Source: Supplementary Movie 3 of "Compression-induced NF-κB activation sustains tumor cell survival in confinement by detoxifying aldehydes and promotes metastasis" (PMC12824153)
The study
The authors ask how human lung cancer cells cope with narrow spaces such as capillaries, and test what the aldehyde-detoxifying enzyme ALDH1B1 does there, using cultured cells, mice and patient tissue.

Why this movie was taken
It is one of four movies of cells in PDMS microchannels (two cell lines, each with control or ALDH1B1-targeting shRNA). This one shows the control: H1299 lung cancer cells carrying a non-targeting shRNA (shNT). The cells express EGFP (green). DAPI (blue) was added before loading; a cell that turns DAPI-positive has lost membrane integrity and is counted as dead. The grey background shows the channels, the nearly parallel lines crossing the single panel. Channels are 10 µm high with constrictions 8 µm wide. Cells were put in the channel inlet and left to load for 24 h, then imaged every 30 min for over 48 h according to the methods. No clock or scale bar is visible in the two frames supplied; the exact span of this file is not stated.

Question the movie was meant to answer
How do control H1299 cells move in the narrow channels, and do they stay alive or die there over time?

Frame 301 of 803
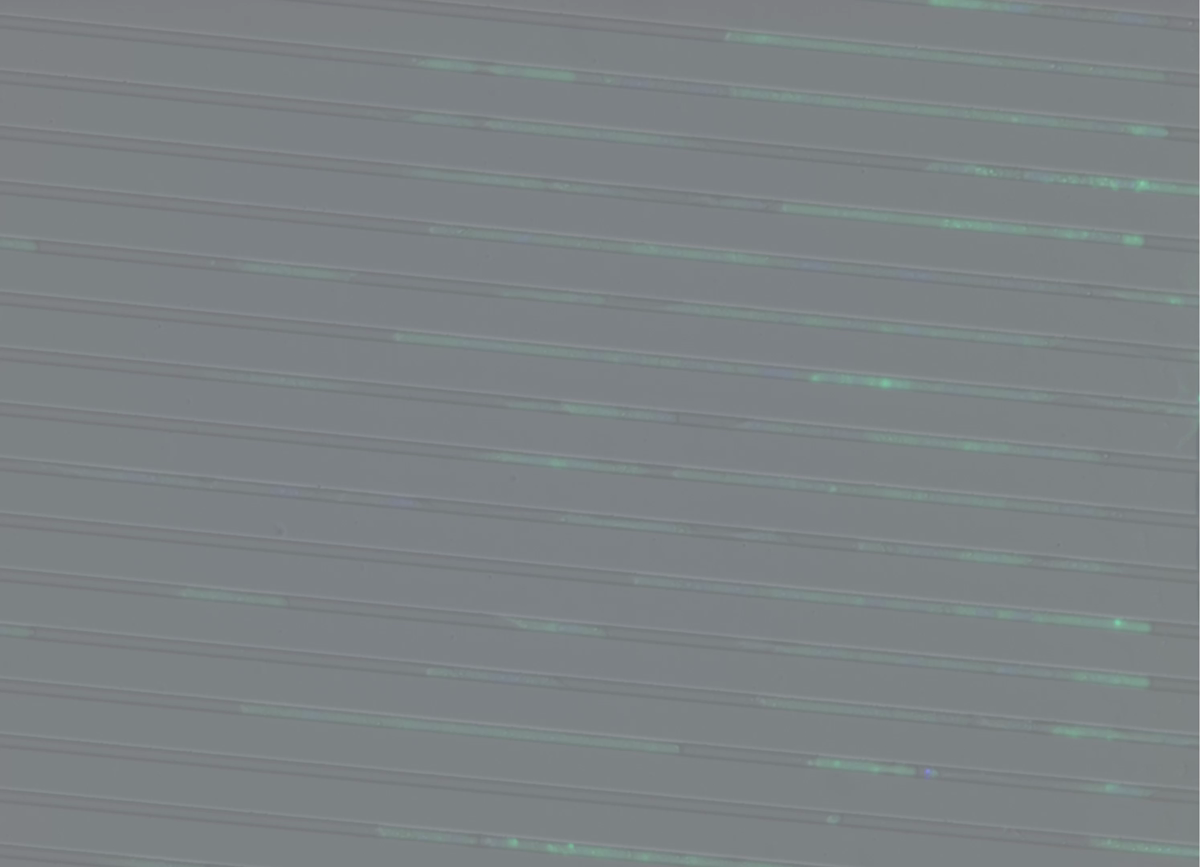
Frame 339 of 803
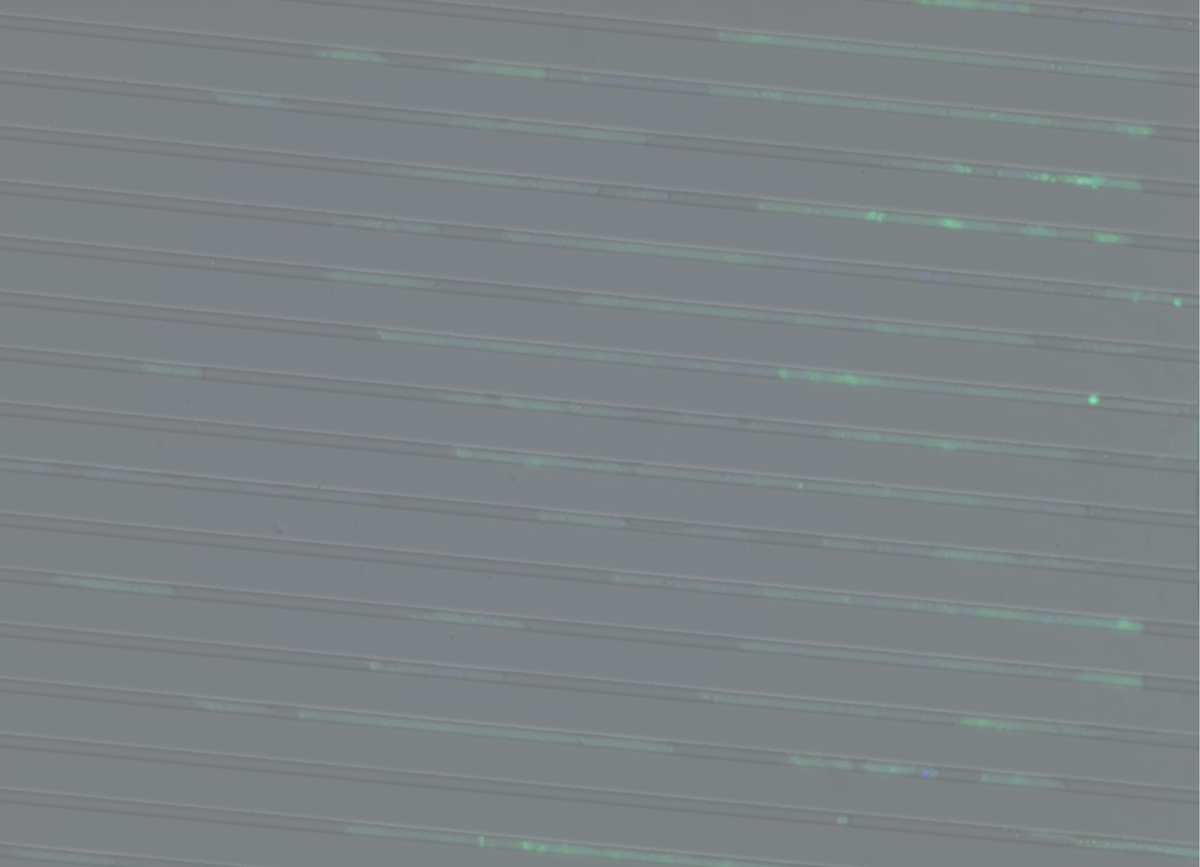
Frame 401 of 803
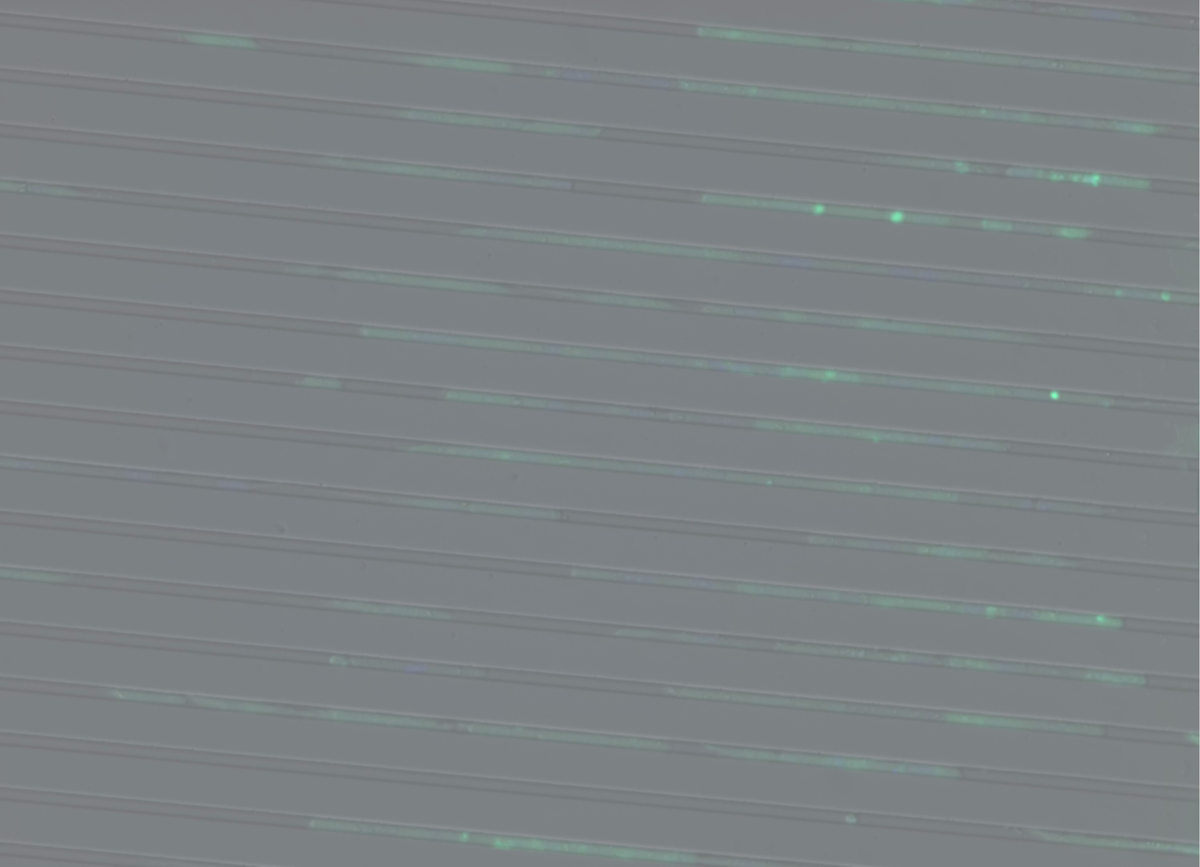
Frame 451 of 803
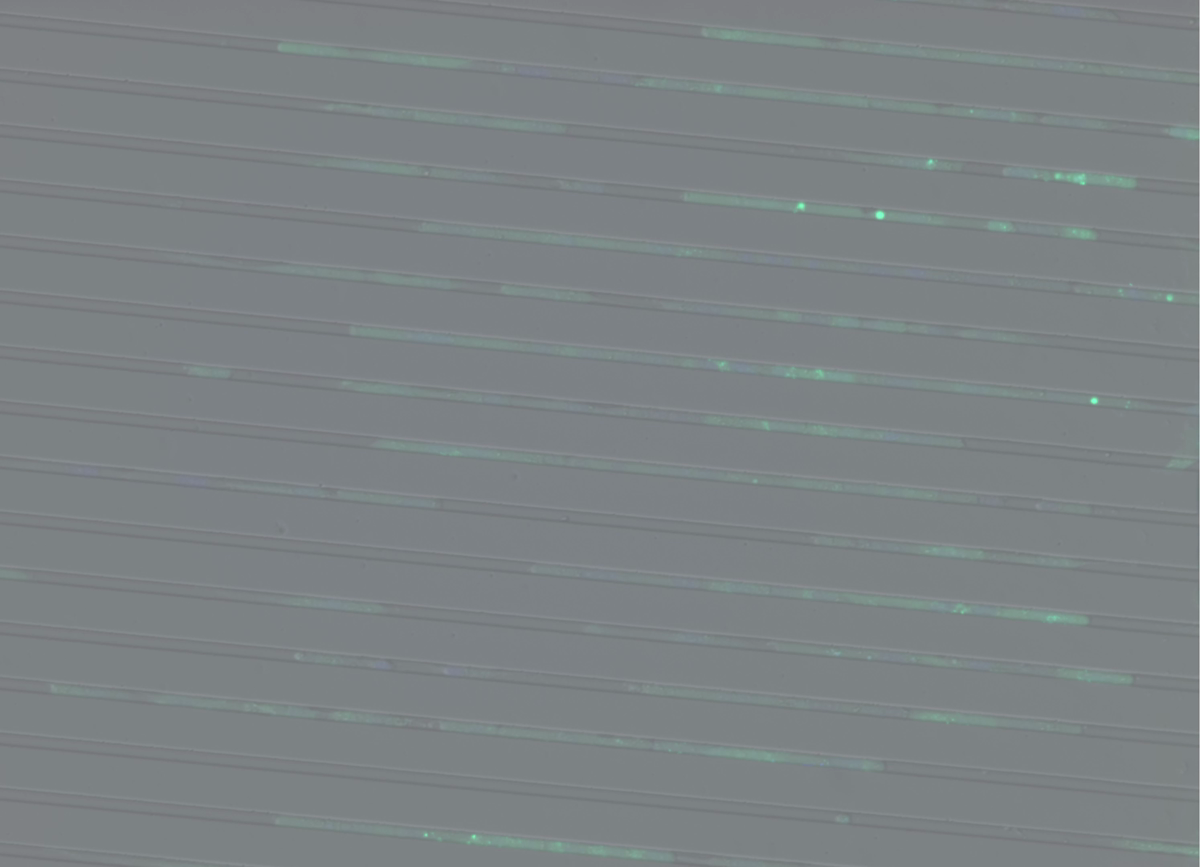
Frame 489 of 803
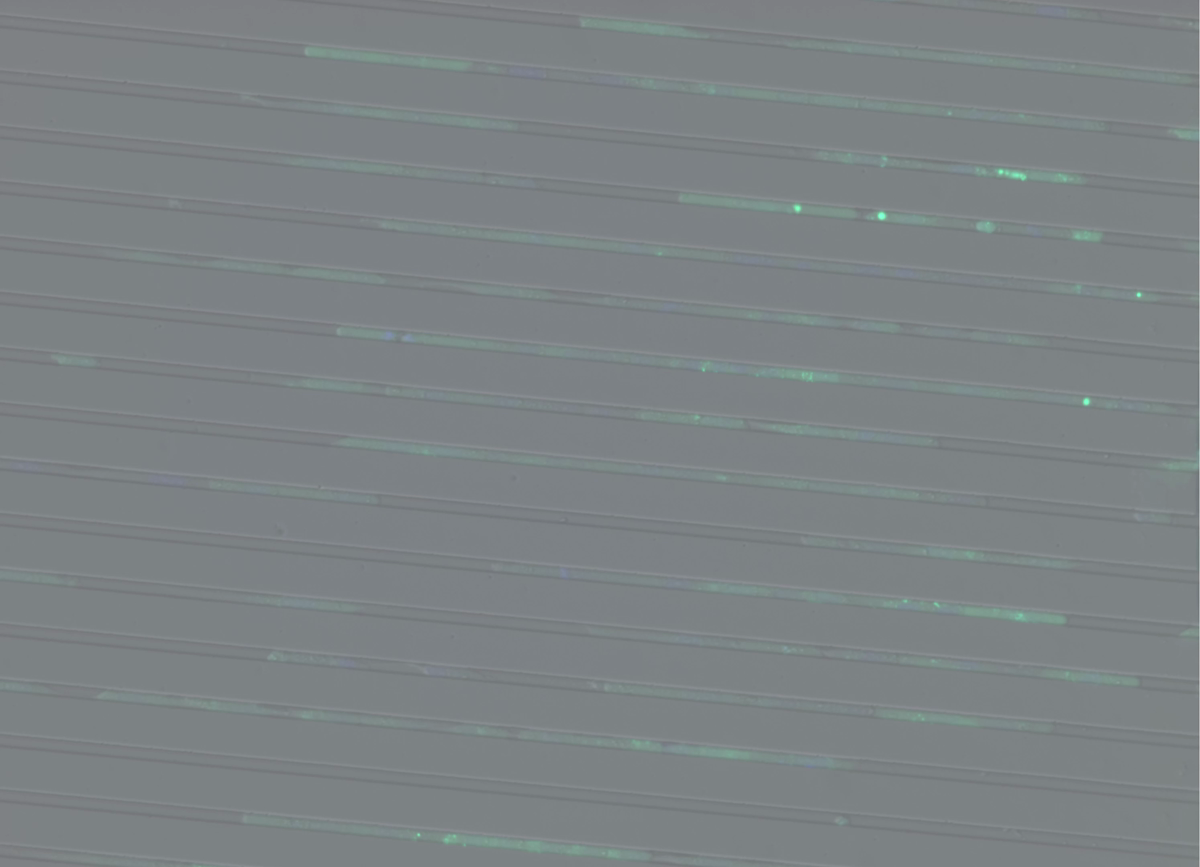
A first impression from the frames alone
A living cancer cell turns back, covers a corpse, and the corpse then travels with it. Seen: the corpse stays put after losing EGFP. It weakens into specks along a living cell's edge when that cell reverses onto it, and the specks then move outward with the living cells. Known: cancer cells can phagocytose other cells (PMC6695441). Inference: the living cell adheres to or engulfs the remains, which would keep a one-cell-wide passage open. The reversal toward the corpse also raises the possibility of attraction to dying material, though one case could be chance.

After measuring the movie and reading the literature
Crawling cancer cells pick up and move corpses
In channels about one cell wide, a dead lung cancer cell lay still until a living cell came back over it, then broke into pieces that moved with the living cells, one piece later staying behind on the wall.

These images cannot show whether a corpse is inside, on or beside a living cell: there is no z-stack, membrane marker or inhibitor. What can be tested is motion.

A rounded, bright H1299 cell slides in from the right and becomes DAPI-positive at frame 301. It was round before it came into view, so it is a poor example of death by squeezing. It lies still at x=927 while the nearest living edge retreats, the gap growing from 12 to 32 px. By frame 345 the living body is seen as two; the nearer moves back 40-45 px and covers the corpse by 351-357. The compact blue becomes a wall-side patch and a front speck, and EGFP-corrected blue falls by about half. Both then move outward. One holds 59-72 px from the rear of the following cell; the other goes about 110 px, and from about frame 445 a patch stays on the wall side almost to the end. The first reader missed that drop-off, which argues against stable engulfment of that piece.

Eight static blue bodies across the four movies moved when a living cell reached them, but I selected them because they moved. Four were covered and travelled with the cell: this one, two in Movie 4, one in Movie 2. One moved before visible contact and then appeared within a cell's outline. Three look like pushing or abutting. Towing from behind, which pushing cannot explain, is seen in two Movie 4 channels.

Results against a strict rule: a body in Movie 4 stays at 1117-1133 under living cells, and bodies in Movies 2 and 4 shift about 25 and 65 px without visible contact. So contact often, not always, precedes motion, and I give no rate.

Attraction has no support. Fourteen rightward steps of at least 20 px occur among 1,291 cell-steps in Movie 3, and only this one has a bright corpse in its channel: turning back does not need a corpse, and one case cannot show that a corpse promotes it. That passages are kept open is untested.

The paper uses these movies only to say that ALDH1B1 loss raises death; the figures, captions and files I searched do not treat corpses. Uptake of dead neighbours by non-professional phagocytes is established. What remains is carriage and deposition in narrow channels, not found in a limited search. A DAPI-positive spot in a travelling EGFP-dim body in Movie 1 warns against reading every blue spot as an inert corpse.

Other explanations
1. Pushing or fluid displacement in a nearly plugged channel: about 50% as a contributor overall, about 15% as the whole cause of the Movie 3 event. For: 3 of the 8 moved cases, plus two shifts without visible contact. Against: bodies towed behind a cell and brought back on reversal (2 channels).
2. Fragments wedged between cell and wall and dragged by friction: about 35% for fragment A. For: off-centre position and later deposition. Against for B: steady offset to one cell's rear edge.
3. Attraction to the corpse: about 7%. Among 1,291 isolated cell-steps in Movie 3, 75 moved >=5 px right and 14 moved >=20 px right; only 1 of those 14, this event, had a DAPI+ body above the same threshold in its channel. One event cannot show attraction, and re-spreading after separation from the left body gives the same motion.
4. Specks are DAPI in living nuclei: <5%; nuclei are faint and broad, the specks sharp and appearing as the corpse disappears. Caution: in Movie 1 a bright DAPI+ spot lies inside an EGFP-dim body that travels x≈500 to 50, so blue is not always an inert corpse. Movie 2 y580 also involves an EGFP-dim cell.
5. Splicing, drift or display artefact: <3%; repeats accounted for, walls fixed, specks survive unmixing.
6. A passage is "kept open": not supported; no blocked-channel comparison, and debris is also pushed, piled or left.

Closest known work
Nearest opened: PMC7864402 (passages): epithelial cells, including bronchial BEAS-2B, phagocytose dead homotypic cells, more in G2 and even in mitosis. Same: living cells take up dead neighbours of the same kind. Left as new here: carriage in both directions and deposition inside narrow channels, in cancer lines; uptake itself is not new.
PMC6695441 (passages opened): the reader's citation; its data are on normal tissue lines, and it says phagocytosis by cancer cells has been described for decades.
Abstracts only, not opened: PMC9632905 (live engulfment by senescent tumour cells, unconfined); PMC4609350 (homotypic cell-in-cell in tumour sections); PMC10820749 (dying-cell cargo exchanged between glia); PMC12675006, PMC6510777, PMC11806051 (cells in microchannels, no corpse carriage in the abstract).
Nine queries of titles and abstracts found no paper on corpse towing in confinement; that is a limited search.

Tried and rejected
Automatic census of static blue bodies: 2 episodes in Movie 3, 25 in Movie 1, 41 in Movie 2; its printout was cut before Movie 4, it splits one body into several episodes and misses EGFP-dim cells (many gaps read 999), so I used it only to choose channels for hand review and give no rate of carriage per contact. Many bodies it marks stay static to the end with no contact visible at kymograph scale.
Pooled distance test: 130 steps with gap >=50 px, median |step| 1 px, 25% >5 px; 93 nearer steps, bin medians 7-9.5 px, 64-73% >5 px. Same EGFP-dim problem; steps of one corpse are not independent.
Against the strict rule "moves only on contact": Movie 2 y635 and Movie 4 y677. Against "contact moves it": Movie 4 y605.
Attraction: no support. Blue loss as digestion: overlap, spreading and focus can do it. Death from squeezing: this cell arrived rounded. Mitosis: not resolved.

